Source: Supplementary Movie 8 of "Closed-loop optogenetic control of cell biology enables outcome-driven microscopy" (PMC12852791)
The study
The authors build a microscope that segments living cells in real time and uses a feedback controller to adjust optogenetic light towards a user-defined target. They test it on cell migration and on nucleocytoplasmic transport.

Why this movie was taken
It tests control of several cells at once. Human U2OS cells carry doxycycline-inducible NLS-mCherry-LEXY, a red fluorescent protein with a nuclear import signal and a nuclear export signal uncaged by blue light. Expression differs between cells. Left: fluorescence image (grey), with seven cells labelled in colour. Blue light is delivered to a region in the centre of each cell, its dose set separately by pulse-width modulation. Right: plot building up over time, colours matching the cells, with nucleus intensity (left axis, counts/s) and irradiance (right axis, µW/cm²); the line style for each is not keyed. The black dashed line is the common setpoint, about 600 counts/s. The meaning of the early grey band is not stated. Frames 15 s apart; clock 00:00 to 29:45 min. Scale bar 10 µm.

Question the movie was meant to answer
How does nuclear intensity in each cell behave relative to a shared setpoint when light is adjusted cell by cell, and what irradiance does each cell receive?

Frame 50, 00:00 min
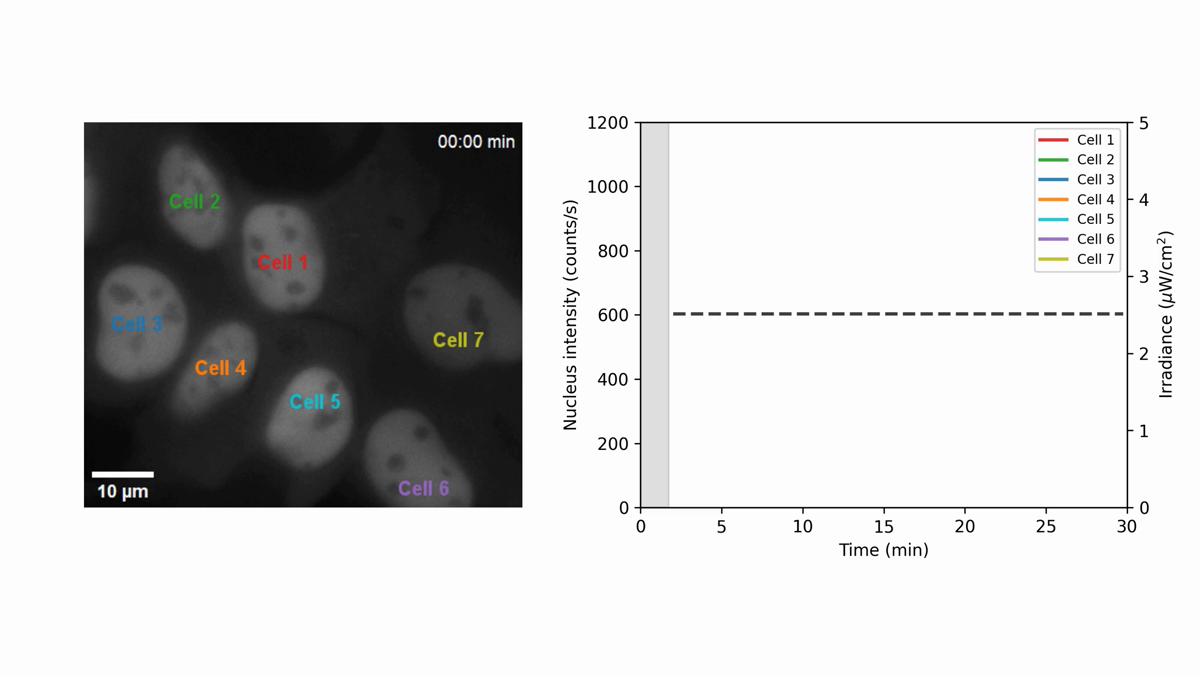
These U2OS cells are holding the NLS-mCherry-LEXY reporter mostly in their nuclei, as expected when import dominates and the export signal is caged. Every labelled nucleus stands out against a faint cytoplasm, and the dark patches inside are probably nucleoli, which the reporter largely avoids.

The nuclear level is a balance of two flows through the nuclear pores. Importins carry the protein in by its NLS. From other work, blue light makes LEXY's LOV2 domain release its C-terminal helix, exposing an export signal that CRM1 recognises; in the dark the helix refolds within minutes and import wins again. Light therefore sets the export rate in a graded, reversible way, moving existing protein rather than making or destroying it.

The cells start from different pools: nuclei 1, 3 and 5 are among the brightest, 2, 4 and 6 are somewhat dimmer, and 7 is clearly the dimmest, consistent with uneven induced expression. The experiment asks whether separate light doses can bring them all to about 600 counts/s. Since light can only push reporter out, a cell whose dark level lies below that target could not be lifted to it; cell 7 is the one to watch. No intensity or irradiance has been plotted yet.

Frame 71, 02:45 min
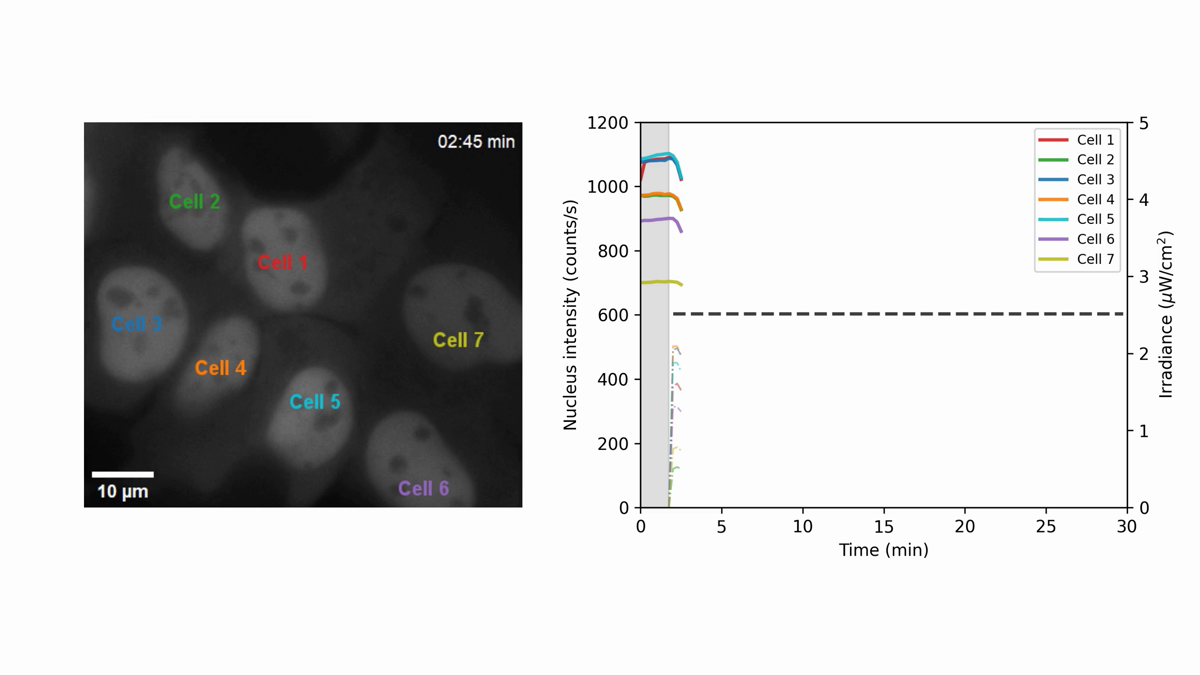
Blue light has tipped the transport balance, and the nuclei are starting to export reporter. Through the grey band all seven nuclear levels are essentially flat (apart from a brief early rise in cell 1), so import and any leak outward were near balance and imaging alone was not bleaching them. Near the band's end the thin broken traces, probably irradiance, jump from zero, and within about half a minute the nuclei dim: cells 1, 3 and 5 from about 1,090 to 1,020 counts/s, 2 and 4 from about 970 to 925, and 6 from about 900 to 860. Cytoplasm brightens slightly, which favours CRM1-driven relocation over loss of fluorescence.

The bend is gradual, probably because LOV2 molecules must uncage and then pass the pores. Cell 7 barely falls, but its dark level of about 700 lies above the setpoint, so it should be reachable by export. Doses already differ, from about 0.5 to 2 µW/cm².

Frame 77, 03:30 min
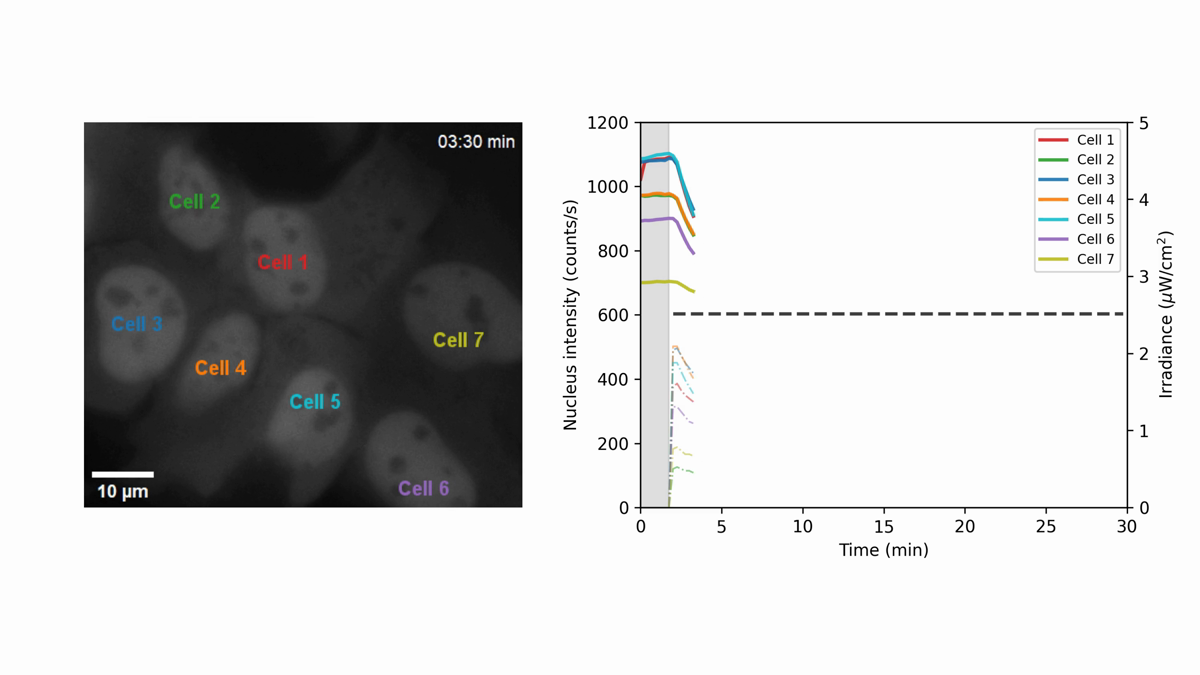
Export now clearly outpaces import in every labelled cell. Over this interval nuclei 1, 3 and 5 drop from about 1,020 to 910–930 counts/s, 2 and 4 from about 925 to 850, 6 from about 860 to 790, and 7 only from about 695 to 670. The cytoplasm beside nucleus 1 and around nucleus 5 brightens as the nuclei dim, strengthening the case for relocation through the pores. Brighter nuclei lose more counts, as expected if export scales with the pool of uncaged reporter, though most also receive more light.

The doses shrink by roughly a tenth to a fifth while all seven nuclei remain above target, as expected if feedback eases off as the error narrows. Nuclei keep falling, probably because enough LOV2 stays uncaged.

Cells 2 and 4 fall almost together, yet cell 2 gets about 0.45 µW/cm² against nearly 1.7 for cell 4. Cell 2 may export more readily, or catch light meant for its neighbours. An unlabelled nucleus cut by the field edge beside cell 2 also dims as its cytoplasm brightens, so light probably reaches cells outside the labelled set. In other work, cells outside a confocally scanned spot kept their reporter (PMC4748110), so such spread is not inevitable, and this cell may also have been addressed without a label.

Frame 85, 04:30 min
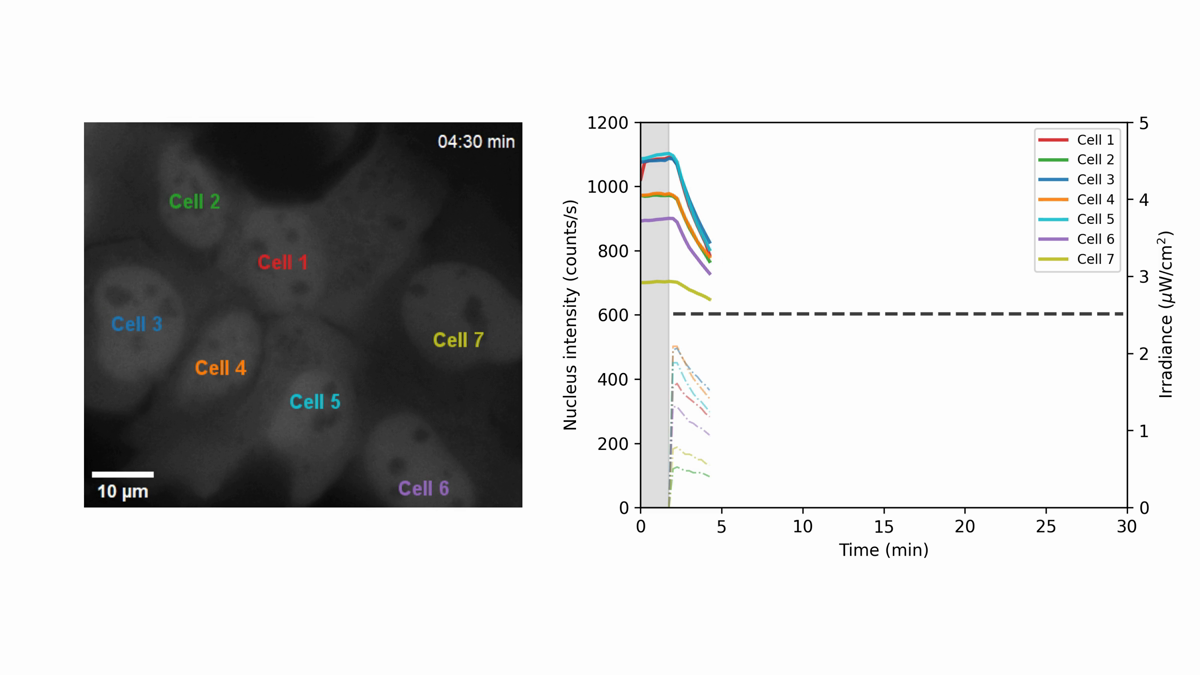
Export still exceeds import in every labelled cell, but the net loss is slowing in most of them as the two flows move toward balance. Nucleus 6 falls from about 790 to 730 counts/s and nucleus 7 from about 670 to 650, both slower per minute than before. Shrinking doses, a smaller nuclear pool and re-import of exported reporter probably all contribute.

Cell 5 is closest to an even distribution: its cytoplasm is now only slightly dimmer than its nucleus, so that border is hard to see. Nucleus 1 has faded too but is still clearly brighter than its filling cytoplasm, and nuclei 2, 3, 4, 6 and 7 also stand out. The nucleolar patches remain dark, which suggests the nuclei are intact and the reporter has simply redistributed.

The cells are converging from above: a spread of about 400 counts/s in the dark is now about 180. Cell 3 receives the most light, roughly 1.5 µW/cm², yet at about 825 it now lags cells 1 and 5, at about 795–810. Cells therefore differ in export response per dose, perhaps through transport capacity or cytoplasmic volume. None has reached 600.

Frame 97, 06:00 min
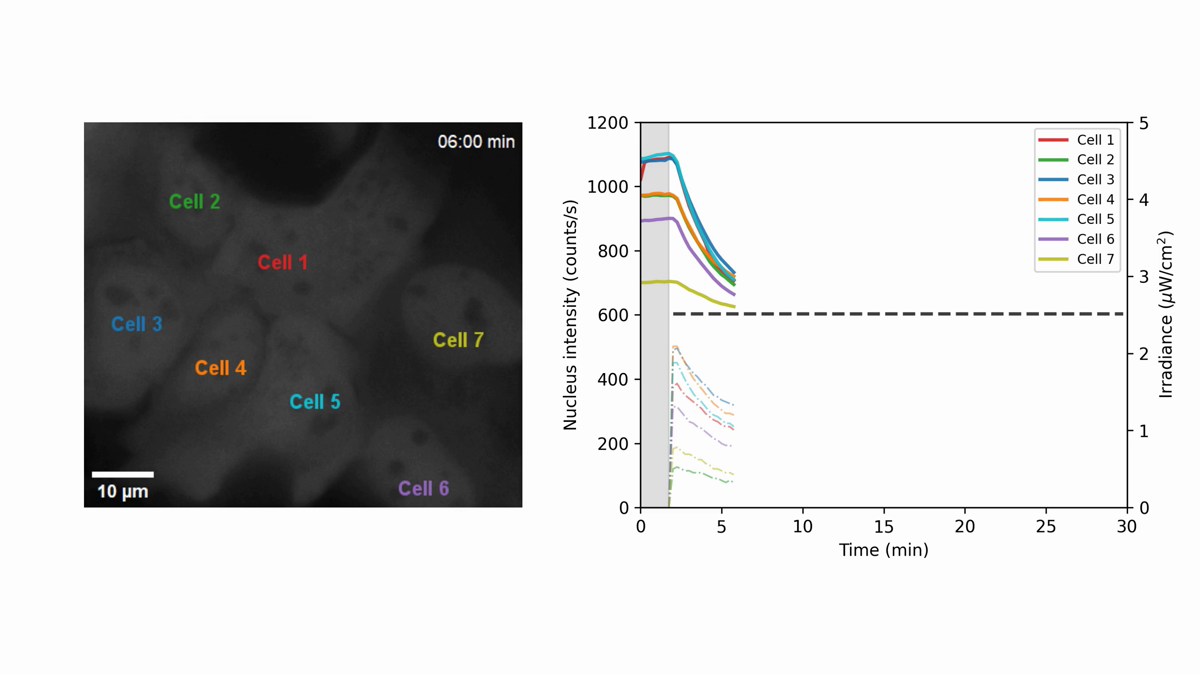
Export still exceeds import in all seven cells, but the two flows are nearing balance as the nuclei approach the target. Nucleus 3 falls from about 825 to 735 counts/s, a slower rate per minute than before, and nucleus 7 creeps from about 650 to 625. The spread has narrowed to roughly 110.

The cells have reached different degrees of redistribution. In cell 1 nucleus and cytoplasm now look nearly equal, with nucleoli as the main landmarks, and nucleus 5 is already a shade darker than the cytoplasm beside it. Further depletion there probably works against the concentration gradient, which CRM1 can do using the RanGTP gradient. Nuclei 3, 4 and 7 still stand out from their dimmer cytoplasm, so the same nuclear count does not mean the same nuclear-to-cytoplasmic ratio.

The doses fall more slowly than the error: in cell 3 the distance from setpoint has shrunk by about three quarters since illumination began, but irradiance only from about 2 to 1.3 µW/cm². Sustained light makes sense, because LOV2 keeps refolding and import never stops. Cell 2 still needs the least, about 0.3.

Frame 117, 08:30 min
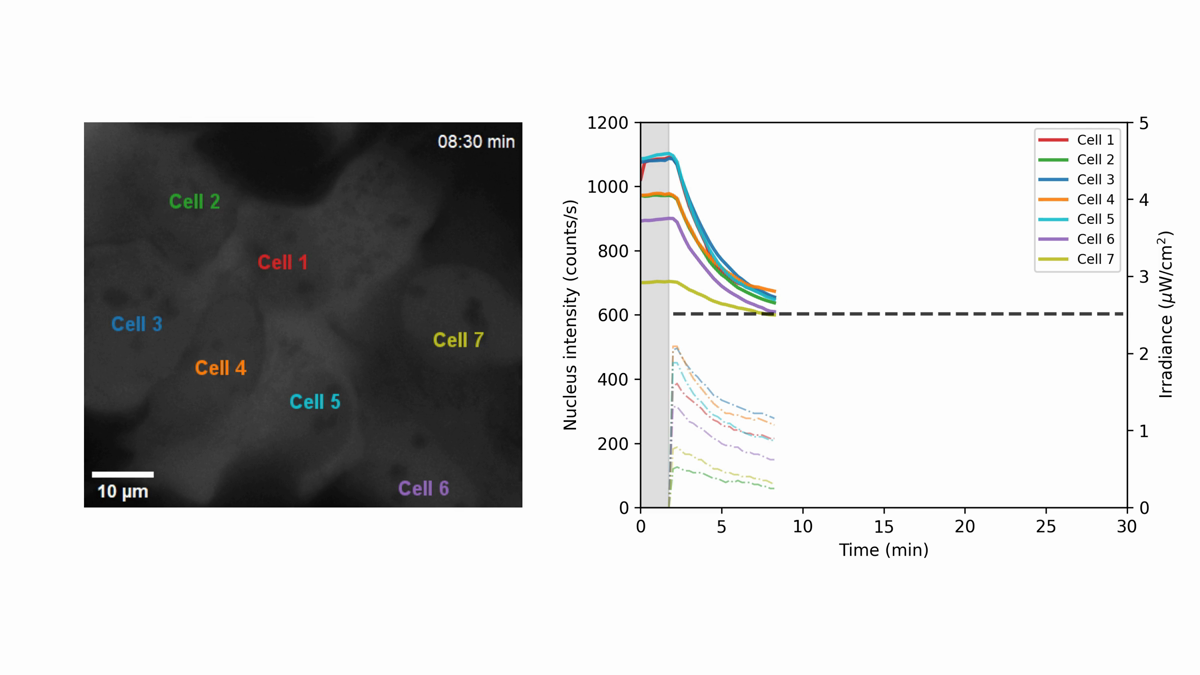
Export and import have come close to balance in nuclei 6 and 7, which reach the target first: cell 7 touches about 600 counts/s and cell 6 about 610. Both still receive light, roughly 0.3 and 0.6 µW/cm², consistent with a steady dose being needed to offset continuing import and LOV2 refolding.

The other nuclei still lose reporter, but slowly. Cell 3 falls from about 735 to 655, and cells 1, 2 and 5 reach about 640–650. Cell 4 slows most, from about 720 to 675, and becomes the highest despite one of the largest doses, about 1.1 µW/cm².

The original distribution has now inverted in cells 1 and 5: their nuclei are darker than their own cytoplasm, so reporter is probably being exported against its concentration gradient, as CRM1 can do. Nucleus 7 remains brighter than the cytoplasm around it. Nucleus 4 has faded to about the same brightness as its own cytoplasm, and the dark line around it follows the edge of cell 4 against brighter neighbours. Its plateau could mean strong re-import. Alternatively, with the nuclear border lost, the measured region may include brighter cytoplasm and overstate the nuclear level; these frames cannot decide.

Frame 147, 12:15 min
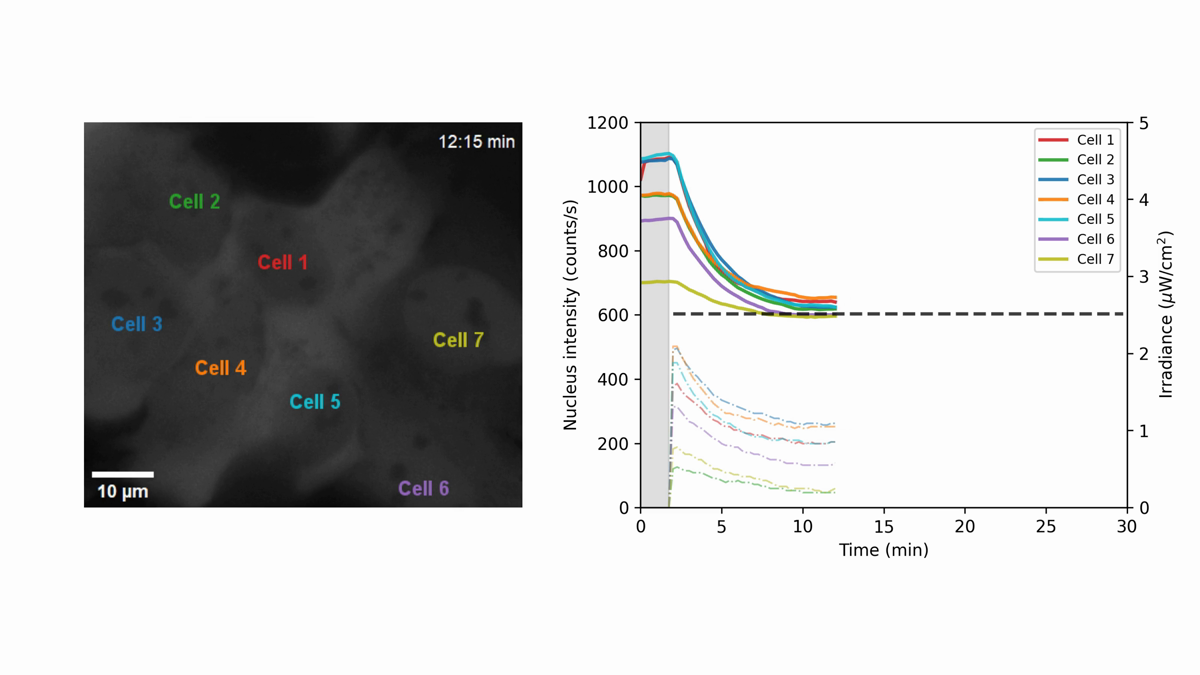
Export and import have come into near balance in all seven cells. Most of the remaining loss happens before about 10–11 min, after which the nuclear levels run almost flat, spread over only about 60 counts/s. Nuclei 6 and 7 hold at or just below 600. Nucleus 3 falls from about 655 to 620 and settles with 2 and 5 at about 615–625, while 1 and 4 stall at about 640 and 655.

The doses level off too, from about 0.2 µW/cm² in cells 2 and 7 to about 1.1 in cell 3. Each nucleus is therefore in a light-maintained steady state, in which continued export probably offsets ongoing import and LOV2 refolding.

Cells 1 and 4 stay above target without a clear rise in dose, so the controller is not yet removing that offset. In cell 1 part of the offset is probably not nuclear: the interior of its nucleus looks as dim as that of nucleus 3, although it reads about 20 counts/s higher, and bright cytoplasm now surrounds it and may be included in the measurement. In cell 4 the nuclear border is lost, so strong re-import and added cytoplasmic signal remain equally possible.

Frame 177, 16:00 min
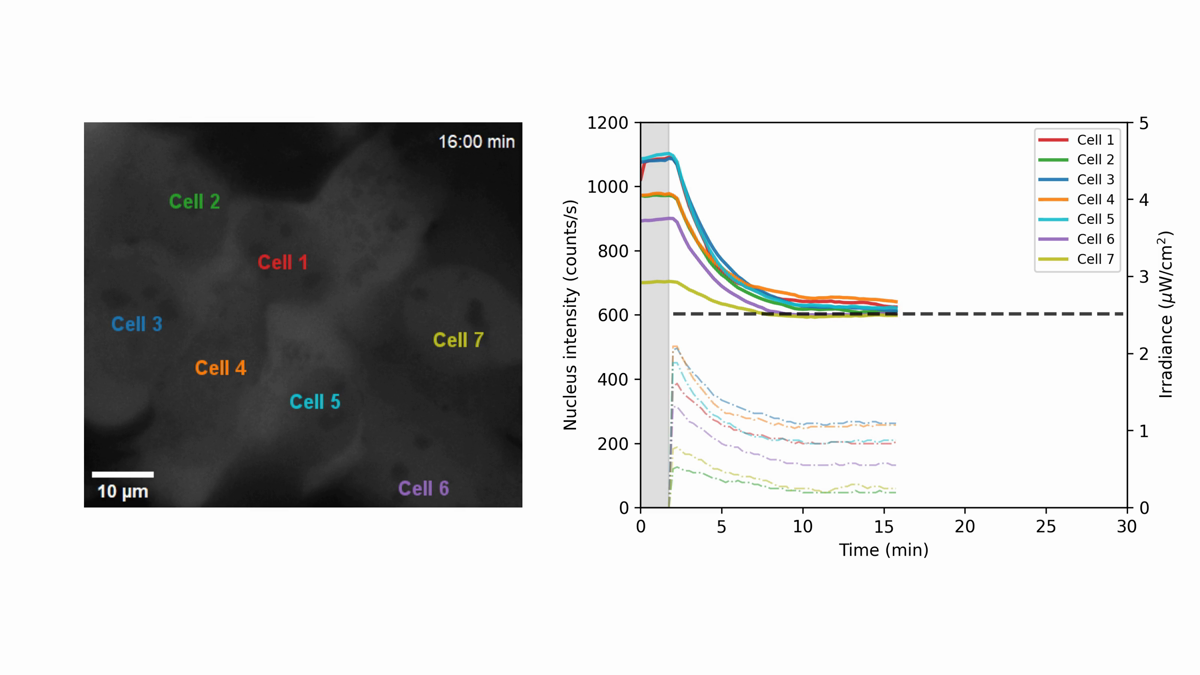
The cells hold a light-sustained balance between export and import, and the remaining differences shrink slowly: the spread of nuclear levels narrows from about 60 to 40 counts/s. Nucleus 1 changes most, slipping from about 640 to 625, mainly after about 14 min, while nucleus 4 eases from about 655 to 640 and is still the highest. Nuclei 2, 3 and 5 drift to roughly 605–620, and 6 and 7 stay near 600.

Cells 1 and 4 get closer to target without a sustained rise in light, near 0.8 and 1.1 µW/cm², so their earlier stall was not a fixed floor. The interior of nucleus 1 darkens steadily, away from its edges, which favours slow net export over a change in how much neighbouring cytoplasm is measured. Bleaching is an unlikely cause, because the field as a whole keeps its brightness. In cell 4, whose nuclear border is lost, a change in overlying cytoplasm cannot be excluded.

The dose in cell 7 rises briefly to nearly 0.3 µW/cm² with no matching dip in its nucleus. A small, short change in uncaged LEXY is probably buffered by slower transport through the pores.

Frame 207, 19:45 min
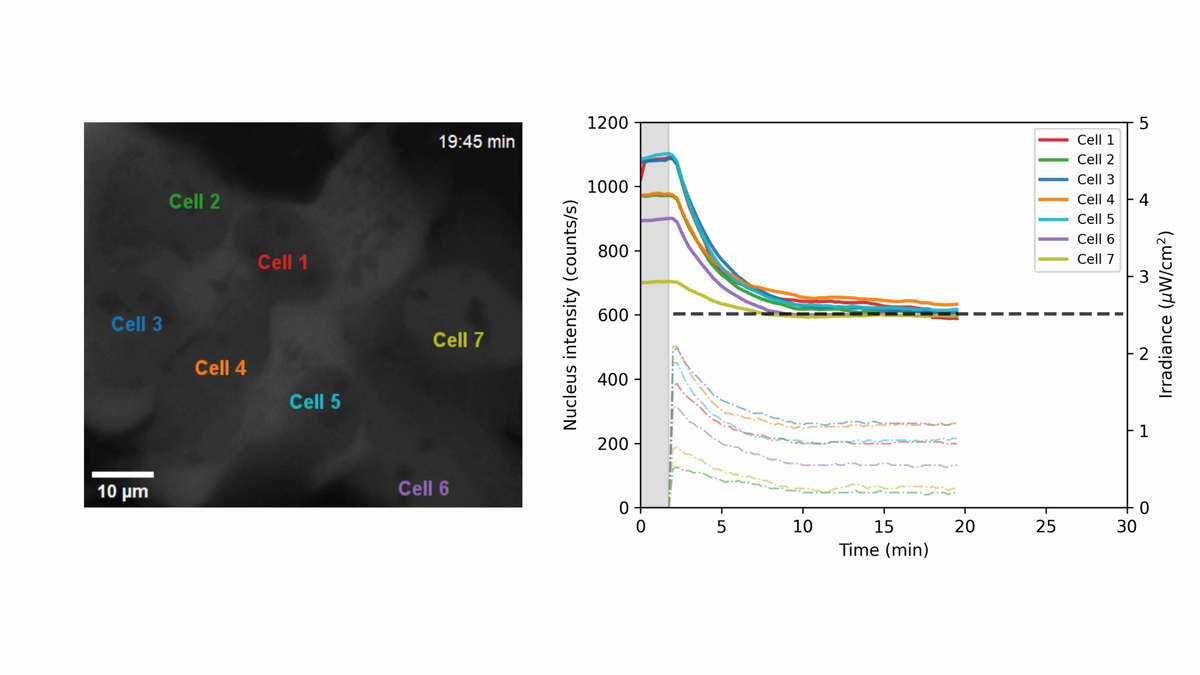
Export and import stay nearly balanced in most cells, but nucleus 1 sinks past the target, reading about 625 counts/s at first and just under 590 at the end. Two things contribute. The nuclear interior darkens slowly and smoothly throughout, so export probably holds a slight lead over import. The reading, however, drops from above target to about 590 within less than a minute at about 18 min and then flattens, while the interior shows no step at that moment. That abrupt part is therefore more likely a change in the measured area, leaving out bright cytoplasm that had inflated the value, than a burst of export. The dose stays near 0.8 µW/cm², so stronger illumination did not drive the loss, and it shows no clear cut in response yet.

Nucleus 4 eases only from about 640 to 633 and remains highest at nearly 1.1 µW/cm², while the other five sit at about 595–615. Doses still differ five- to sixfold between cells 2 and 3, so similar nuclear levels are being held by cell-specific light. The total spread stays near 45 counts/s, because cell 1's undershoot offsets the slow convergence elsewhere.

